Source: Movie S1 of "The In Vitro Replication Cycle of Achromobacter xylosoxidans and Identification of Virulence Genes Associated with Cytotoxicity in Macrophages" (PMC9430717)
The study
The authors infect cultured J774a.1 mouse macrophages with A. xylosoxidans strain GN050, an opportunistic pathogen also found in cystic fibrosis lungs, and follow the bacteria and the host cells over time.

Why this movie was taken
It is the condition without continuous antibiotics. Cells were infected (MOI 5 in the movie legend) for 30 min, treated for 30 min with antibiotics to kill extracellular bacteria, then put in medium without those antibiotics (chloramphenicol was kept only to maintain the bacterial plasmid). Single panel: bright field merged with fluorescence. Green: bacteria expressing sfGFP from plasmid pDBD2sfGFP. Red: propidium iodide (PI), which enters cells with damaged membranes and stains nuclei. Blue: most likely Hoechst 33342, a nuclear stain listed in the live-imaging methods but not in this legend. Imaged every 15 min for 20 h; the matching figure gives 1 to 20 h post-infection. No clock is printed. Scale bar 25 µm.

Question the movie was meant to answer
When and where, if at all, do the bacteria multiply, and how do host cell shape and membrane integrity change over the same period?

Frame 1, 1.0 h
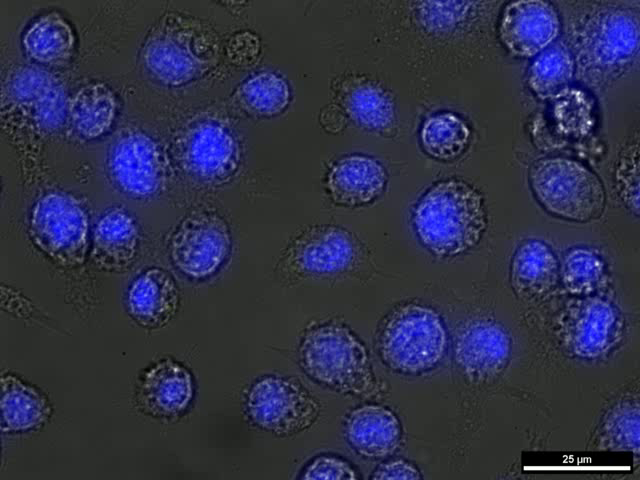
J774a.1 macrophages are phagocytes: they engulf bacteria into phagosomes, which normally acidify and fuse with lysosomes, killing the contents. The experiment asks whether *A. xylosoxidans* survives that route. Because extracellular bacteria were antibiotic-treated and the killing drugs then removed, early growth should come mainly from bacteria sheltered inside cells, although any that escape or survived outside could now multiply too. sfGFP reports the bacteria, and PI reports host cells whose plasma membrane no longer excludes it.

At this point the macrophages are largely intact and only lightly loaded. Nearly every cell has a nucleus labelled by the DNA stain (probably Hoechst), and none shows PI. Most are rounded, with a granular, vesicle-filled cytoplasm, while a few are spread with thin processes, a mix common in J774 cultures. The vesicles are probably endosomes, lysosomes and phagosomes. One refractile, granular cell beside bright fragments, with little nuclear stain, may already be unhealthy.

The merged view is too bright to reveal them, but the fluorescence-only version of this field (Movie S2) shows about 15 dim, separate sfGFP specks. Most lie on or at the margin of macrophages, usually one to three per cell, so bacteria are already cell-associated; one focal plane cannot say which are inside.

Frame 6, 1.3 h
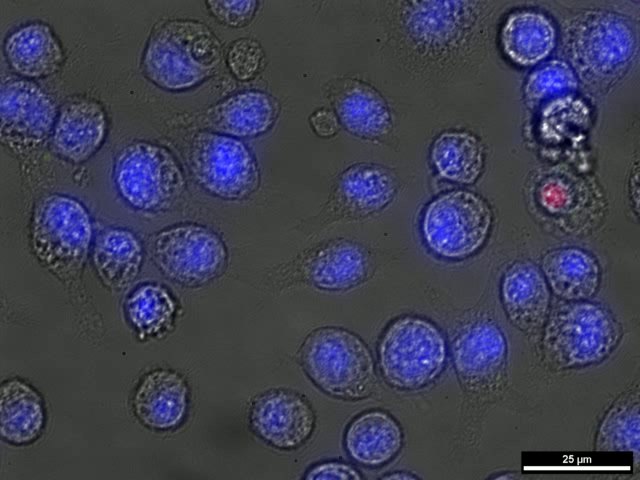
One macrophage has lost its plasma membrane barrier: the smooth, oval cell next to the refractile cell excluded PI at 1.0 h, and now PI labels its nucleus. The switch took no more than one imaging interval. The nucleus is far more compact than its neighbours', and the cytoplasm has turned pale and granular with an indistinct edge. This fits lytic death, with chromatin probably condensing as the membrane failed. The cell's smooth, dimly stained look beforehand suggests it was already failing. This is one of the more heavily loaded cells: three sfGFP specks already sat at its margin at 1.0 h and stay there as it dies. That makes infection a plausible cause, but antibiotic handling or ordinary culture turnover could also explain a single death. The refractile cell beside it still excludes PI.

The other macrophages remain intact and motile. Several shift by a few micrometres, some drawing out tapered tails or coming into contact with neighbours, so their cytoskeletons are working. Many carry a single dim speck, and the number of specks across the field does not rise, so bacterial multiplication is not yet evident.

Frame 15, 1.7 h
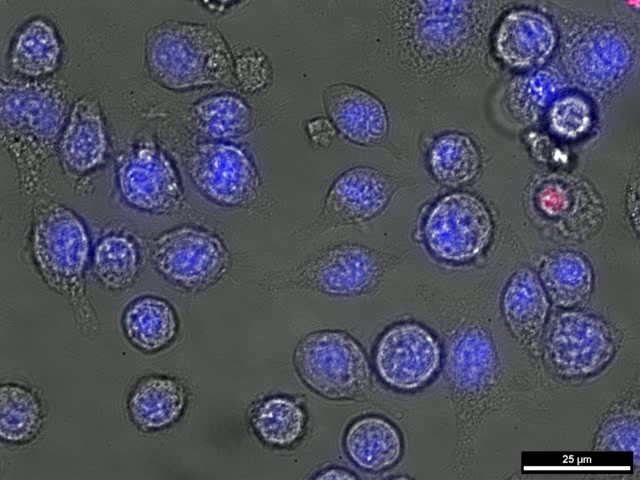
Most living macrophages are actively remodelling their surfaces, but one is starting to die by swelling. The small cell directly above the refractile one, which still excludes PI, has condensed its nucleus and gained a pale, rounded envelope well beyond its old edge by 1.7 h. Loss of volume control before the barrier admits PI suits an early stage of lytic death.

Elsewhere the small cell with a knobbly, bleb-like margin at 1.3 h became smooth and round early in the interval and still excludes PI. Recovery like this fits reversible, actin-driven ruffling or blebbing better than progressive apoptosis. Another cell in the same cluster has roughened its upper margin, probably into ruffles, while its neighbour has narrowed to a point. The refractile cell has become smooth and rounded and stands clear of the bright fragments; its weak nuclear stain leaves its health uncertain.

The dead cell keeps its compact PI-positive nucleus and pale remnant without dispersing. A second PI-positive object has appeared at the field's edge, but it could have drifted in already dead. Dim sfGFP specks remain scattered on cells at about their starting number, so the bacteria are persisting rather than visibly multiplying.

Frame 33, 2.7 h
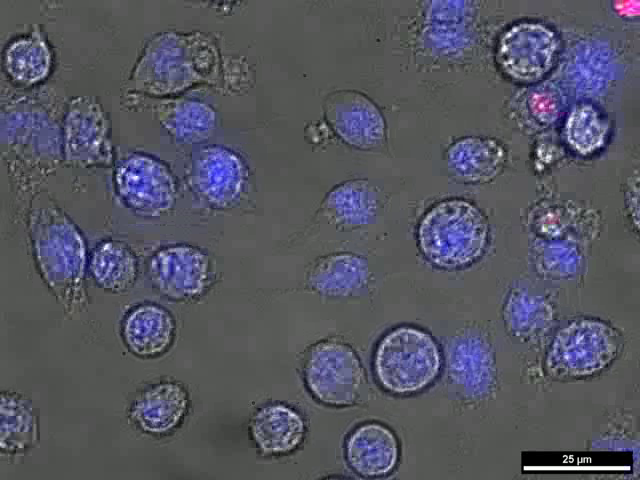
A second macrophage has lost its membrane barrier, in the cluster above the first dead cell. It had already swollen into a pale envelope around a compact nucleus at 1.7 h, and PI filled that nucleus at the next time point, about 2.0 h. Swelling followed within a quarter of an hour by rupture suits lytic death such as pyroptosis better than slow apoptosis. A bacterium sits at this corpse's edge and two or three at the first corpse's, but single bacteria also sit on cells that look healthy. The number of sfGFP specks has not risen since 1.0 h, so visible overgrowth did not precede these deaths; injected or secreted toxins, innate sensing of few bacteria, or handling stress could cause them.

PI fades in both corpses by 2.7 h, by about a third in each, perhaps as DNA degrades or leaks out, though bleaching or focus could contribute. A living macrophage leaves its group below and reaches the first corpse by about 2.2 h, then stays against it. It may be sensing "find-me" signals, but engulfment is not visible.

Most other macrophages still exclude PI, and several keep moving or changing shape. The apparent loss of thin processes late in the interval is unreliable because image compression worsens.

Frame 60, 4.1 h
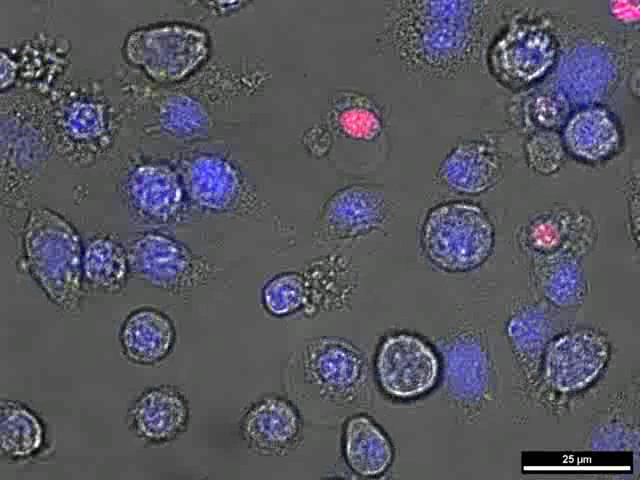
Death is spreading among the macrophages by at least two visible routes, while the bacteria give their first sign of multiplying. The spindle-shaped cell begins to admit PI at about 3.2 h; by 3.4 h PI labels its shrinking nucleus, and a pale, balloon-like envelope then surrounds it. Swelling with rupture suits pyroptosis or another lytic death. By 3.9 h, a cell lower in the field has a compact nucleus within a pale balloon but still excludes PI at this stage, so it may be following.

Other macrophages bleb vigorously while excluding PI. One rounds up inside a ring of beads by 3.2 h; another blebs by 3.6 h, then becomes a compact nuclear body beside a cluster of vesicles. This resembles apoptosis, with actomyosin contraction probably driving the blebs, but caspase activity is not reported.

The overall sfGFP signal roughly doubles over the interval, as single specks become pairs or small clumps: on the lower margin of a large, moving upper macrophage and just beside it, at the tail of a spread left-edge macrophage, and at one pole of the spindle-shaped corpse. Two of these hosts still exclude PI. Their bacteria may be inside, but the plane cannot prove it.

The first corpse's PI signal recovers, so its earlier dip was probably focus rather than DNA loss; the second corpse's keeps falling.

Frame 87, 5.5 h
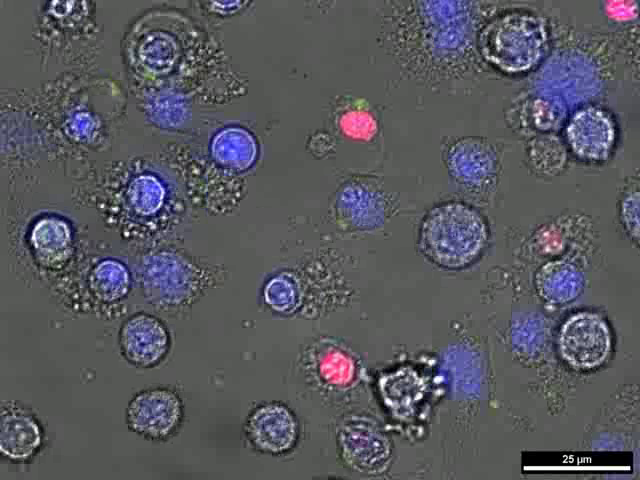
Bacteria now build up within the outlines of macrophages that still exclude PI, and death accelerates. Clumps on the large upper macrophage enlarge while it moves, rounds by 5.1 h and gains a pale envelope by 5.5 h. The spread left-edge macrophage rounds up by 4.4 h with several bright sfGFP clusters inside its outline. In a round macrophage near the lower edge, a single faint spot at 4.1 h becomes a compact clump that travels with the cell as it changes shape; PI enters this cell only at 5.5 h. Signal that grows and moves with an intact host is best explained by multiplication inside it, although bacteria stuck to the surface remain possible in a single plane.

The haloed cell flagged at 4.1 h takes up PI by 4.4 h, so there swelling came before rupture, as expected for lytic death. Others dismantle themselves before PI can enter: left-hand neighbours collapse into compact, PI-excluding nuclear bodies beside vesicle clusters, one by 4.4 h and another between 5.3 and 5.5 h, when a large round cell beside the ruptured haloed one also blebs violently. This abrupt collapse with an intact barrier suits apoptosis.

Several of these collapsing cells show no clear bacterial clump, so burden and death are only loosely coupled.

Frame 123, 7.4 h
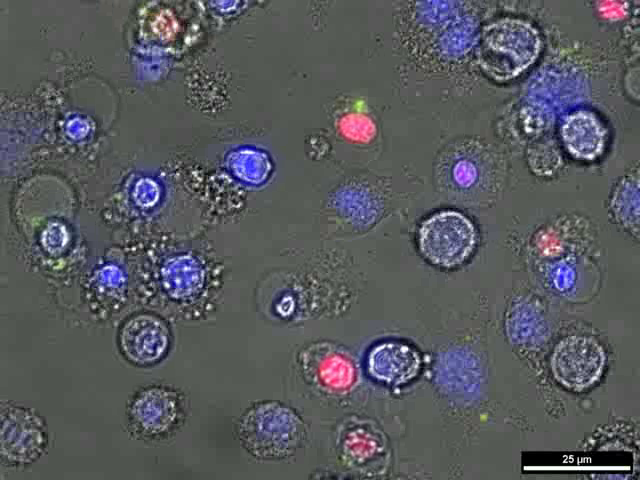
Ballooning now emerges as a common late stage of macrophage death, and it can come well before PI entry. The large upper cell swells first, begins admitting PI by 5.9 h, and then shrinks into a beaded remnant. A spread macrophage at right condenses its nucleus inside a round, pale envelope by 6.8 h and takes up PI by 7.4 h. Other compact cells, including one that died by the apoptosis-like route, put out balloons by 6.0 to 6.5 h. In that one and in the cell that had rounded up inside beads, only a faint trace of PI appears from about 7.1 h, rising slowly. A balloon therefore does not itself mark rupture, and the line between apoptosis and lysis is less clean than the shapes suggested. Water influx into detached membrane is probable.

Blebbing is not always terminal: the violently blebbing cell is smooth by 5.9 h, and a left-hand cell blebs at 6.5 h and is round again by 7.4 h, both still excluding PI.

sfGFP within the left-edge cell roughly doubles between 5.5 and 7.4 h while it balloons and still excludes PI, so bacteria are probably multiplying inside a dying but unruptured host. The signal also grows on the spindle-shaped corpse. The cell dying at right shows no discrete bacteria, so visible burden still does not predict death.

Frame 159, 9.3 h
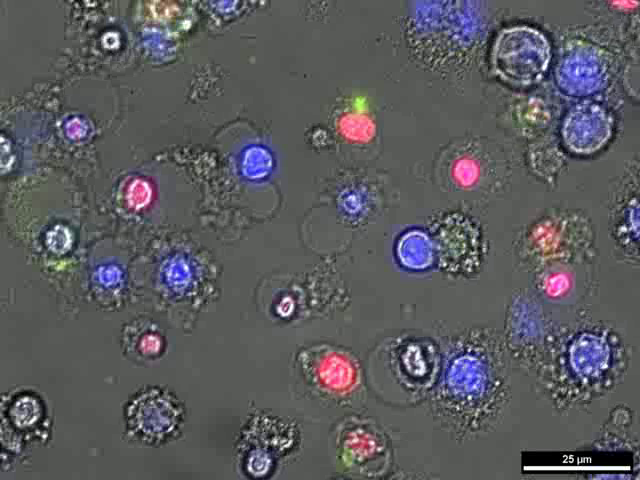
The macrophages are now passing through the death sequence whole. The large round central cell flattens and ruffles at 8.4 h, beads all over by 8.7 h, and between 9.0 and 9.3 h splits into a smooth, PI-excluding nuclear body beside a vesicle cluster. The last step is abrupt, probably cortical contraction or cytoskeletal failure parting nucleus from cytoplasm. Its upper-left neighbour goes from spread to beaded by 7.8 h, then condenses and balloons by 9.3 h.

Several already compact cells admit PI from about 7.9 h, including the macrophage that had settled against the first corpse. In most, PI climbs over one to several hours, consistent with delayed, secondary lysis through small lesions. A round left-hand cell, probably one that had recovered from blebbing, instead shrinks and becomes PI-positive within one interval, between 8.1 and 8.4 h, so such recovery can be temporary.

sfGFP specks spread through the left-edge balloon from about 8.1 h, before that cell's first trace of PI near 9 h, and the compact mass on the spindle-shaped corpse roughly doubles in area. The central cell's vesicle cluster has only a diffuse glow without discrete bacteria, which may be autofluorescence. Bacteria are therefore multiplying in or on certain dying and dead hosts; open medium shows no comparable build-up.

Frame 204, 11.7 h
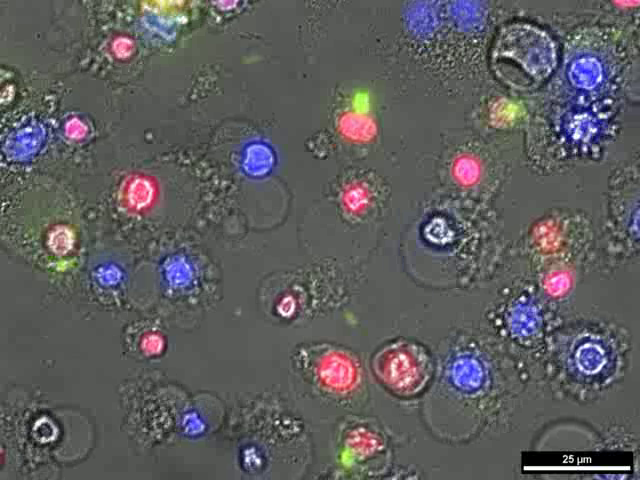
The macrophages' endgame now shows a repeatable delay. A lower-left cell splits into a nuclear body and vesicle cluster by 9.8 h, then, like the central cell that split by 9.3 h, holds that form for over an hour before its nuclear body shrinks, and balloons surround both bodies by 11.7 h. The lower-left body still excludes PI and the central one shows only a first trace, so ion and volume control probably fail before the barrier admits dye.

Rupture follows in cells further along: the central cell's ballooned upper-left neighbour admits PI from about 9.6 h and is bright by 10.1 h, while the left-edge ballooned cell, already leaking faintly near 9 h, fills slowly until about 10.9 h. A ballooned cell near the lower edge fills just as slowly. Meanwhile late cells enter the sequence, including a smooth round cell at right that beads abruptly by 10.5 h.

sfGFP grows into a compact, bright mass on the spindle-shaped corpse, about doubling in area, and strengthens on the lower corpse, supporting multiplication there. In the left-edge cell the clusters keep enlarging after its barrier fails. Faint elongated sources appear in open medium from about 11 h and stay in place; they are probably free or attached bacteria.

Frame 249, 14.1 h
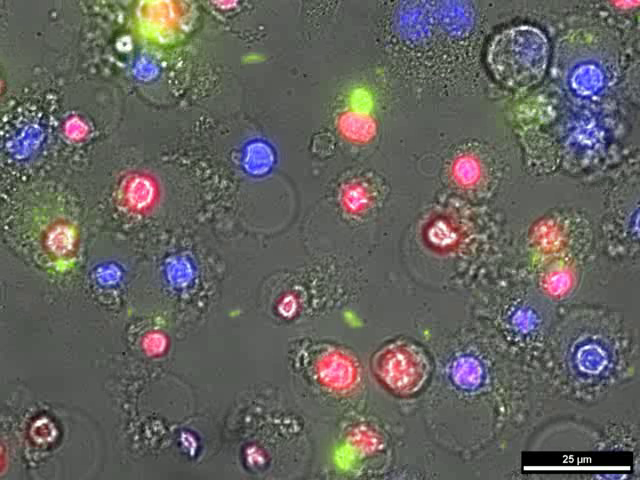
The macrophages that had already split and ballooned now lose their membrane barrier. The central cell fills with PI between 11.7 and 12.5 h, about two and a half to three hours after its nucleus parted from its cytoplasm, and the lower-left cell follows from about 12.9 h, a little over three hours after splitting. Its balloon had collapsed or detached first. Two neighbours near the lower edge, two compact cells at lower right and one at upper right also begin to take up PI, mostly over an hour or more. A beaded cell beside the upper-left corpse condenses to a compact, PI-excluding nucleus. This strengthens the case for delayed, secondary lysis, although some condensed cells still hold out; one long-ballooned cell left of centre shows only a faint trace.

Bacterial multiplication is clearest on the dead: sfGFP masses enlarge on the lower and spindle-shaped corpses, and the upper-left corpse shifts further into view carrying a large one. Elongated sources in open medium stay in place while brightening and thickening, and others appear, so bacteria are growing outside hosts too, perhaps attached and fed by released nutrients.

At upper right, the second macrophage to die abruptly loses most of its visible PI and sfGFP by 12.1 h, though faint signal persists in place. Movement out of focus is likelier than rapid DNA loss or clearance.

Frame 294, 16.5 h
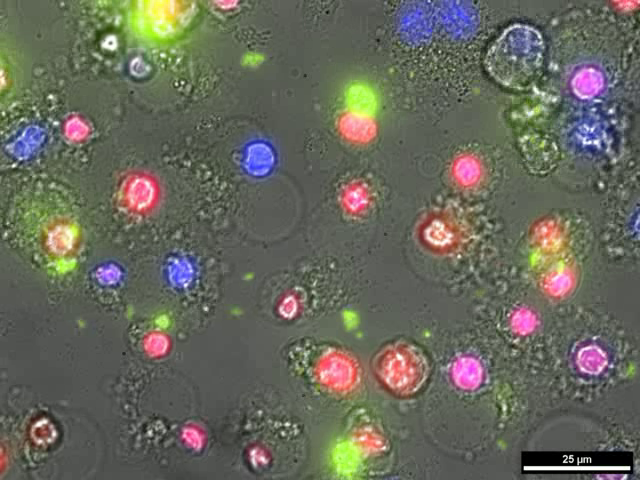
The condensed macrophages keep losing their barrier by slow leakage. At upper right and in two ballooned or vesiculated cells at lower right, PI that began to enter around 12 to 13.5 h keeps building throughout this interval. A third lower-right cell begins filling clearly from about 15.5 h, and a small left-hand cell from about 15.8 h. Such slow filling was already seen in condensed cells at 7 to 11 h, whereas cells that swelled and burst early switched within an interval or two; the pace therefore follows the route of death more than the hour. Gradual entry suits small lesions in a depleted, unrepaired membrane, again favouring secondary lysis. The nucleus beside the upper-left corpse instead shrinks and loses DNA stain by 14.9 h without clear PI; defocus or further collapse could explain this.

sfGFP masses enlarge steadily on the spindle-shaped and upper-left corpses, and a compact one forms beside a small PI-positive corpse. New foci also brighten between the first corpse and the macrophage that died against it. In open medium, elongated sources broaden in place into irregular clusters, now best explained as attached microcolonies. *A. xylosoxidans* therefore multiplies most visibly on or beside dead hosts.

Few macrophages look viable; the round upper-right cell still changes shape and excludes PI.

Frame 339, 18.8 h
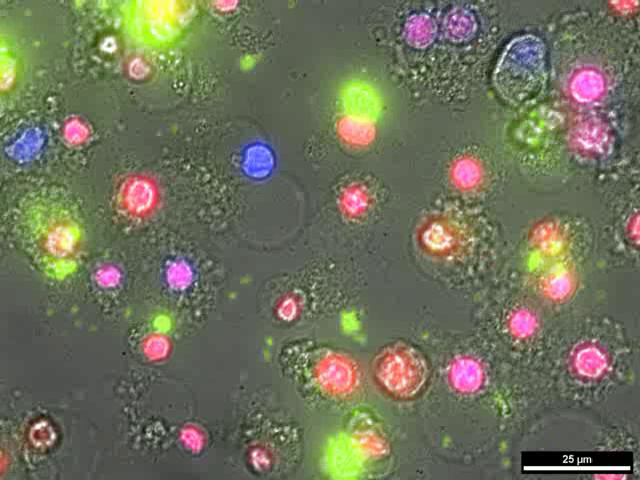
The last intact macrophages are losing their barrier, and one late death is abrupt. The top pair of broad, PI-excluding nuclei, which share one granular cytoplasm, become compact and sharply outlined between 18.0 and 18.4 h, and both admit PI by 18.8 h. This synchrony suggests a binucleate cell with a single failing membrane. Slow leakage continues elsewhere: the speckled nucleus at upper right fills with PI from about 17 h, and two small left-hand cells stain progressively. The cell left of centre that has been ballooned for some ten hours also leaks, but still only faintly. The shrunken nucleus beside the upper-left corpse now shows weak PI, so it probably collapsed further rather than defocused.

sfGFP masses on the upper-left, upper-central and lower corpses widen with blurrier margins, as expected if bacteria multiply and spread outward. The vesicular remnant at upper right brightens and dims several times between 16.8 and 18.8 h, while a row of discrete bacteria in it persists and thickens. The swings are therefore probably an out-of-focus clump moving in depth, not clearance. In open medium the microcolony near the centre grows by about half and many small sources appear, consistent with growth and dispersal.

The upper-right cell elongates and excludes PI.

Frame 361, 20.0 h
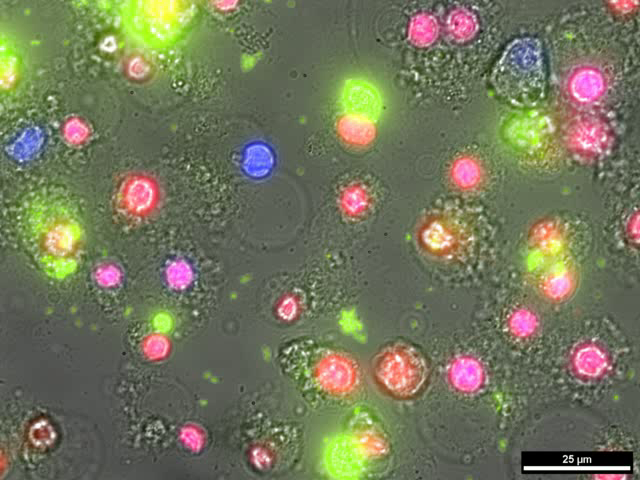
Bacteria persist and probably multiply in a macrophage remnant while the last host cells fail. The vesicular remnant at upper right regains its sfGFP after 18.8 h, unevenly, and forms a bright rounded mass by 20.0 h. Discrete bacteria within it stay visible throughout, so the dim moments reflect depth rather than loss. The open-medium microcolony near the centre spreads into a lobed cluster, and more small sources persist nearby, consistent with growth and dispersal.

The binucleate top cell fills with PI in both nuclei in parallel over the hour, as one shared leaky membrane predicts. The upper-right macrophage touching the remnant becomes narrower and more angular, with a granular cytoplasm, yet excludes PI; it may be ruffling or starting to die. A left-hand cell also still excludes PI. The long-ballooned cell left of centre looks PI-free in the merged view, but in the fluorescence channels alone its nucleus is now dimly stained, so its barrier is leaking very slowly.

Across 20 h, several deaths preceded visible bacterial build-up. Build-up then began within the outlines of a few PI-excluding macrophages from about 4 to 5.5 h, became clearest on corpses and later spread to open medium. Intracellular growth is likely but not proven in one plane, and the cause of death is open without an uninfected control.

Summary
Macrophages engulf bacteria into phagosomes that normally kill them, while an intact plasma membrane excludes PI. At 1.0 h nearly all cells exclude PI, and dim single sfGFP bacteria, visible only in the fluorescence-only version (Movie S2), lie on or at many cells. The first cell admits PI by 1.3 h, and deaths accelerate from about 3 to 5 h. Some cells swell and rupture within one or two imaging intervals. Many others bleb, condense their nuclei, separate nucleus from vesicle-filled cytoplasm, and often balloon, then fill with PI only hours later and slowly, probably because volume control and cytoskeleton fail before the barrier does. By 20.0 h only a few nuclei still exclude PI.

The number of bacterial specks stays near 15 until about 2.7 h. Between 3 and 5.5 h clumps enlarge within the outlines of a few macrophages that still exclude PI. sfGFP then grows into bright masses on certain corpses (7.4 to 20.0 h), and attached clusters broaden in open medium from about 12 h. Dead hosts probably supply nutrients or an attachment surface.

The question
The movie largely answers when and where. Deaths begin before bacterial build-up (1.3 to 2.7 h), and condensation and ballooning often precede PI entry (7.4 h). Build-up starts at about 3.5 to 5.5 h in or on intact hosts: a lower cell carries a growing, co-moving clump before PI enters at 5.5 h, and a left-edge cell's sfGFP roughly doubles from 5.5 to 7.4 h, before PI near 9 h. Later growth is on or beside corpses, then in open medium (compare 7.4, 14.1 and 20.0 h). With gentamicin and polymyxin B kept on (Movies S3 and S4), clusters still grow in PI-excluding cells and beside corpses, and macrophages still die, but open-medium bacteria do not build up. Intracellular multiplication is therefore likely, though a single plane cannot separate inside from surface. There is no uninfected control, so the deaths cannot be firmly attributed to infection. Elsewhere GN050 rapidly lyses macrophages and *A. xylosoxidans* must be taken up to kill them (PMC10353400).

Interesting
First, split and ballooned macrophages hold PI out for hours. One left of centre split at 5.5 h, ballooned by about 8.3 h, showed no PI until about 13 h and is only dimly stained at 20.0 h. Its membrane may leak through small lesions around a cell that has already lost function. I am confident of the delay, less so of the mechanism. *Achromobacter* kills human macrophages by pyroptosis that needs its type III secretion system (PMC7614980), but the compact, slow-leaking forms here look more apoptosis-like. Caspase and gasdermin D reporters, with inhibitors, would separate the two.

Second, bacteria build up on only some corpses, often as one rounded mass beside the nucleus. On the lower corpse the mass follows a clump already present before PI entry. A few intracellular founders may grow within a membrane remnant or matrix. Focal growth is fairly certain, confinement a guess. Confocal stacks with membrane and LAMP1 labels, plus mixed-colour strains, would test confinement and founder number.

Third, visible burden poorly predicts death: many cells die with few or no visible bacteria, while one beside a bright remnant excludes PI at 20.0 h. A few bacteria injecting toxins or triggering inflammasomes could suffice; in other isolates killing needed contact and was lost across a transwell (PMC7614980). My confidence is moderate, because dim bacteria may be missed. Uninfected cells, uptake blockade and secretion mutants would test it.

